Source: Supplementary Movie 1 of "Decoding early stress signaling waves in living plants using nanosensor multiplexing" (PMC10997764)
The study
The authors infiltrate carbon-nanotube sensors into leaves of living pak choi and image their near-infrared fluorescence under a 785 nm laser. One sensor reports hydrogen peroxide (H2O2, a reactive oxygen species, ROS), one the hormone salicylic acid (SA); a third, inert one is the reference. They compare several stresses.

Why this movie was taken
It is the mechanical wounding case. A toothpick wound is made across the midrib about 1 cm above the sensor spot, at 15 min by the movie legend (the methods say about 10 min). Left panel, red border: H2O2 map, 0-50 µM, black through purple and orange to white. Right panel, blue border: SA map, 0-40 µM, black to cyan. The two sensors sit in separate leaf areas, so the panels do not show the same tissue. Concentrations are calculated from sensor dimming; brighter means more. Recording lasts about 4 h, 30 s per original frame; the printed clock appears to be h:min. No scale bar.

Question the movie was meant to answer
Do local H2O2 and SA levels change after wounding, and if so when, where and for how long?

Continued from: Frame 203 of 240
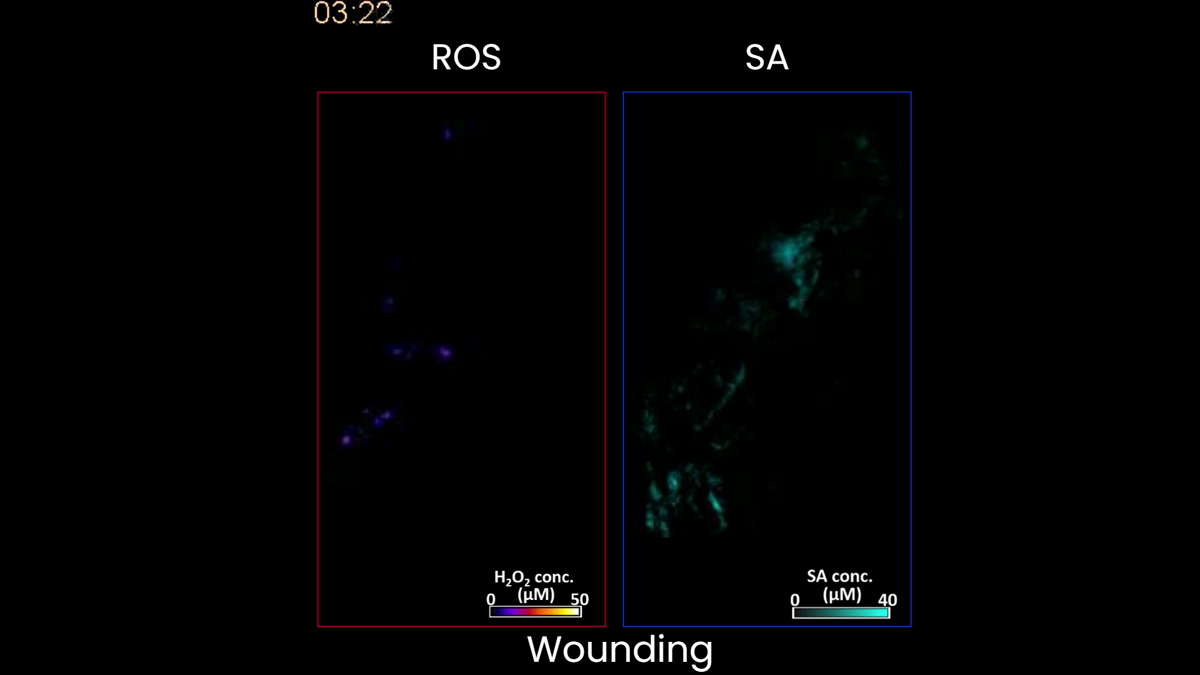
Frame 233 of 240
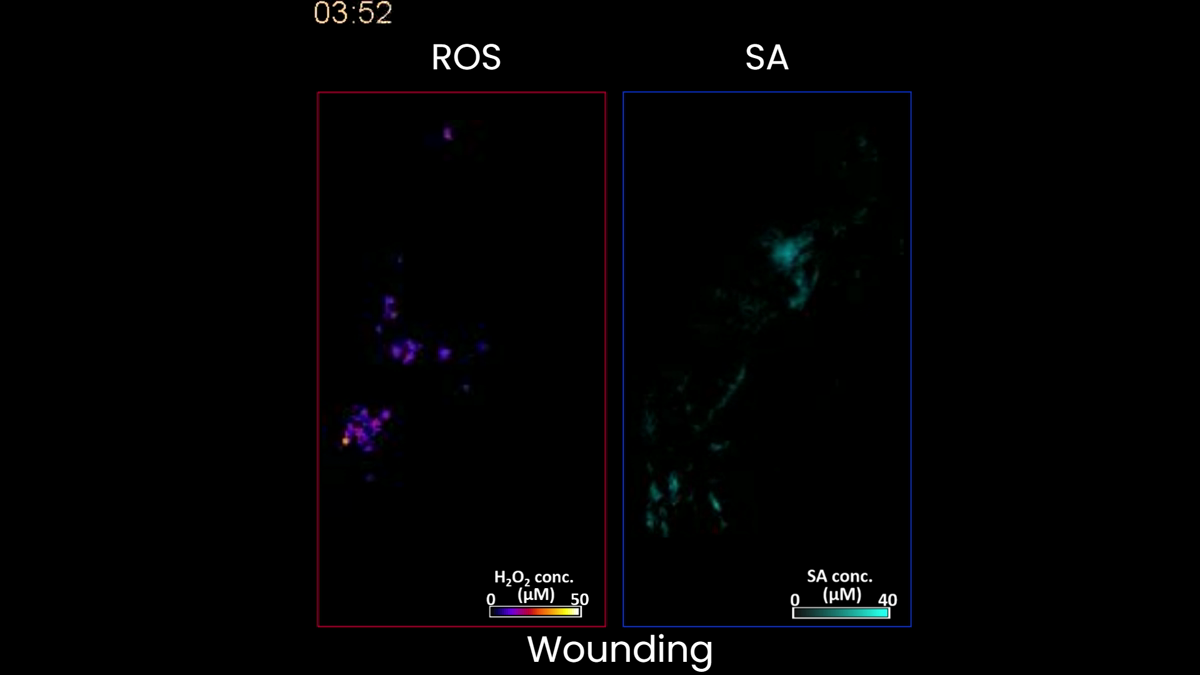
Cells in the H2O2 patch are now accumulating H2O2 again, more than three hours after wounding. From about 03:31 to 03:52, scattered spots in the former lower cluster's region multiply and merge, many reaching roughly 15-20 µM and one at the edge about 35 µM. Sites in and beside the gap between the two former clusters strengthen more weakly; the streak remnant there almost vanishes between about 03:31 and 03:37 and then returns. The former central cluster itself stays dark, although it made one of the strongest first bursts. This sustained, multi-site gain makes my "sporadic" reading less likely, though it is slower and more speckled than the first burst. In tomato, wounding causes a late H2O2 rise over several hours, which depends on jasmonate-pathway signalling; something similar is possible here. Sensor drift or prolonged laser exposure could also contribute.

SA falls by about 40% in its lower area, mostly from 03:31 to 03:44: weaker tissue fades, the strongest spots shrink and the thin line weakens, while the upper core holds. Removal probably now exceeds synthesis there, but local leaf movement or sensor recovery remains possible.

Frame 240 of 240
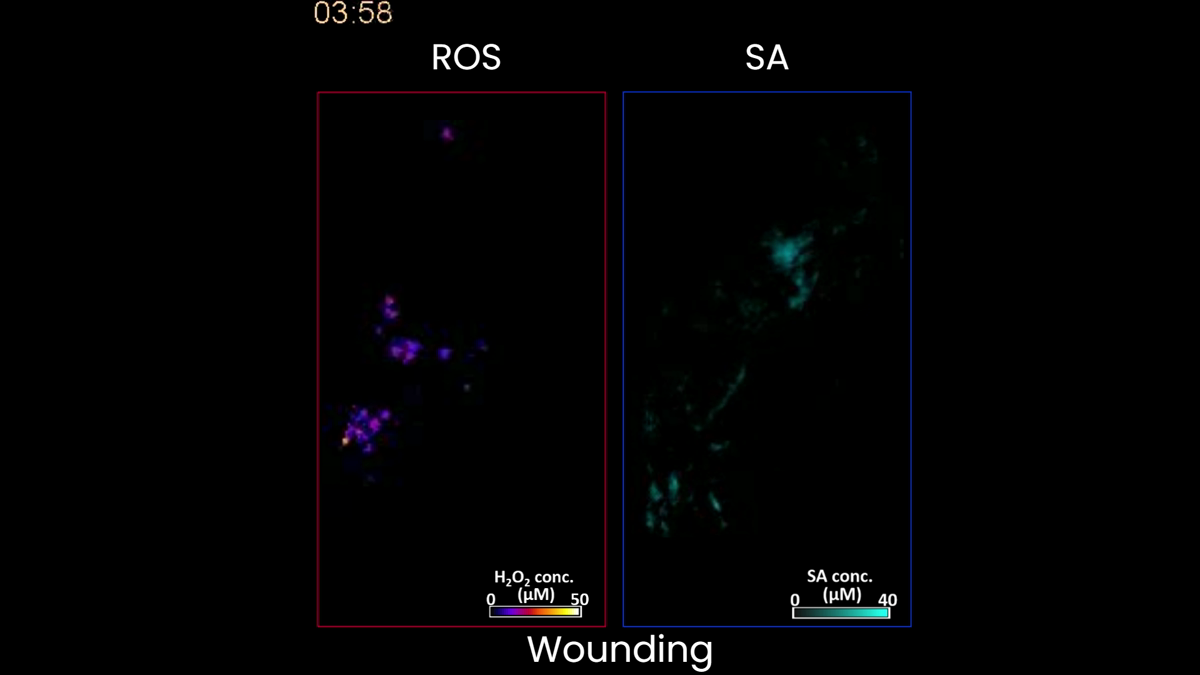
The leaf ends the recording with its late H2O2 rise largely holding rather than growing. From 03:52 to 03:58 the sites in the former lower cluster's region stay at roughly 15-20 µM, with the edge site near 35 µM, so production and removal now roughly balance there. The clearest gain is at a small site beside the gap, level with the edge of the former central cluster: its upper half climbs from about 15 to perhaps 20-25 µM around 03:56 and stays up. Six minutes is too short to call a plateau, and sensor drift would also look steady.

SA is essentially unchanged, so the decline in its lower area has paused, still above its pre-wound level.

Over the whole movie, undamaged tissue answered the distant wound with a patchy H2O2 pulse from about 00:19 to 00:56 that moved outward on both sides of a central gap. SA made a small transient over the same period, then a larger, slower rise from about 01:37. That order is compatible with H2O2 helping to trigger the later SA, but separate tissue patches and no blocking experiment leave causation untested, and no inert-sensor map is shown to exclude drift.

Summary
Undamaged pak choi tissue about 1 cm from a midrib wound raised H2O2 in a short pulse, then accumulated SA over hours. H2O2 surged in separate clusters from about 00:19, reaching or approaching the 50 µM display limit by 00:31. In both main clusters the pulse began on the side facing the gap between them and moved outward: in the lower one from core to flank to far tip, in the central one from core to outer rim and then, weakly, to an outlying patch at 00:52. Core, flank and tip of the lower cluster each stayed above 30 µM for roughly 8-12 minutes. Most sites cleared by 00:52-00:56. Known wound biology suggests calcium and RBOH drove production while catalase and peroxidases removed the H2O2; neither was imaged.

SA rose twice. A small transient climbed from about 00:14 to 10-12 µM at the strongest spots by 00:41, then mostly faded. A larger rise began about 01:37. It peaked in the lower area around 02:08-02:22, near 20-23 µM, fell by more than half in summed signal, partly recovered around 03:07-03:22 and fell again, while the upper area kept rising to about 03:07-03:20 and stayed high. From 03:31 a weaker, speckled H2O2 rise grew from earlier faint spots and was still present at 03:58. That is too slow and patchy to be the same burst, and sensor drift remains possible.

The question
The movie answers this partly. H2O2 clearly rises after wounding: compare frames 1, 33 and 49. The pulse lasts about 35 minutes, outward from inside the patch rather than as one front from the wound. The wound time is uncertain (10 or 15 min) and the wound is out of view, so the delay to the main rise is only about 5-10 minutes. SA also ends higher, most clearly in frames 113, 143 and 240, mainly in two areas and for at least two hours. Its link to wounding is weaker. A slight step came at 00:05, before the wound. The two SA areas also flicker together by a third or more between frames, which points to shared optical or reference noise. In the same study's infection movie SA shows a similar early bump, so that transient is not specific to wounding and could reflect handling. The movie shows no unwounded leaf or inert-sensor map. Because the panels show different tissue, it cannot show that H2O2 causes SA.

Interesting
First, the H2O2 pulse travels outward in both directions from the gap between the clusters, at about the same speed on each side (frames 24, 33, 43, 49). This could be a cell-to-cell relay with recovery behind it, starting where the first isolated spot appeared. I am fairly confident in the pattern, since the isolated spot and dark pocket stay in place and the H2O2 pattern in the infection movie shifts little during its burst; the mechanism is a guess. The infiltration site or uneven sensor loading could set the geometry. Co-imaging the inert sensor and calcium, with an RBOH inhibitor such as DPI, would test it; in Arabidopsis a copper amine oxidase also makes wound H2O2 (PMC10160378), so its mutant would be a useful comparison.

Second, the late H2O2 sites (frame 240) lie in the former lower cluster's region and in or beside the gap, while the former central cluster remains dark. Its cells might be refractory or have more scavenging capacity, or its sensor might be exhausted. Confidence is low. A second wound, then applied H2O2 to check the sensor, would separate these; blocking jasmonate synthesis would test for a late jasmonate-dependent phase.

Third, SA forms a thin line between its two areas that strengthens by 03:11, then weakens but persists (frames 203-240). This might be synthesis or transport along a minor vein, but a fold or uneven loading is equally plausible. Overlaying a vein image and inert-sensor map, then using an SA-synthesis reporter, would test it.

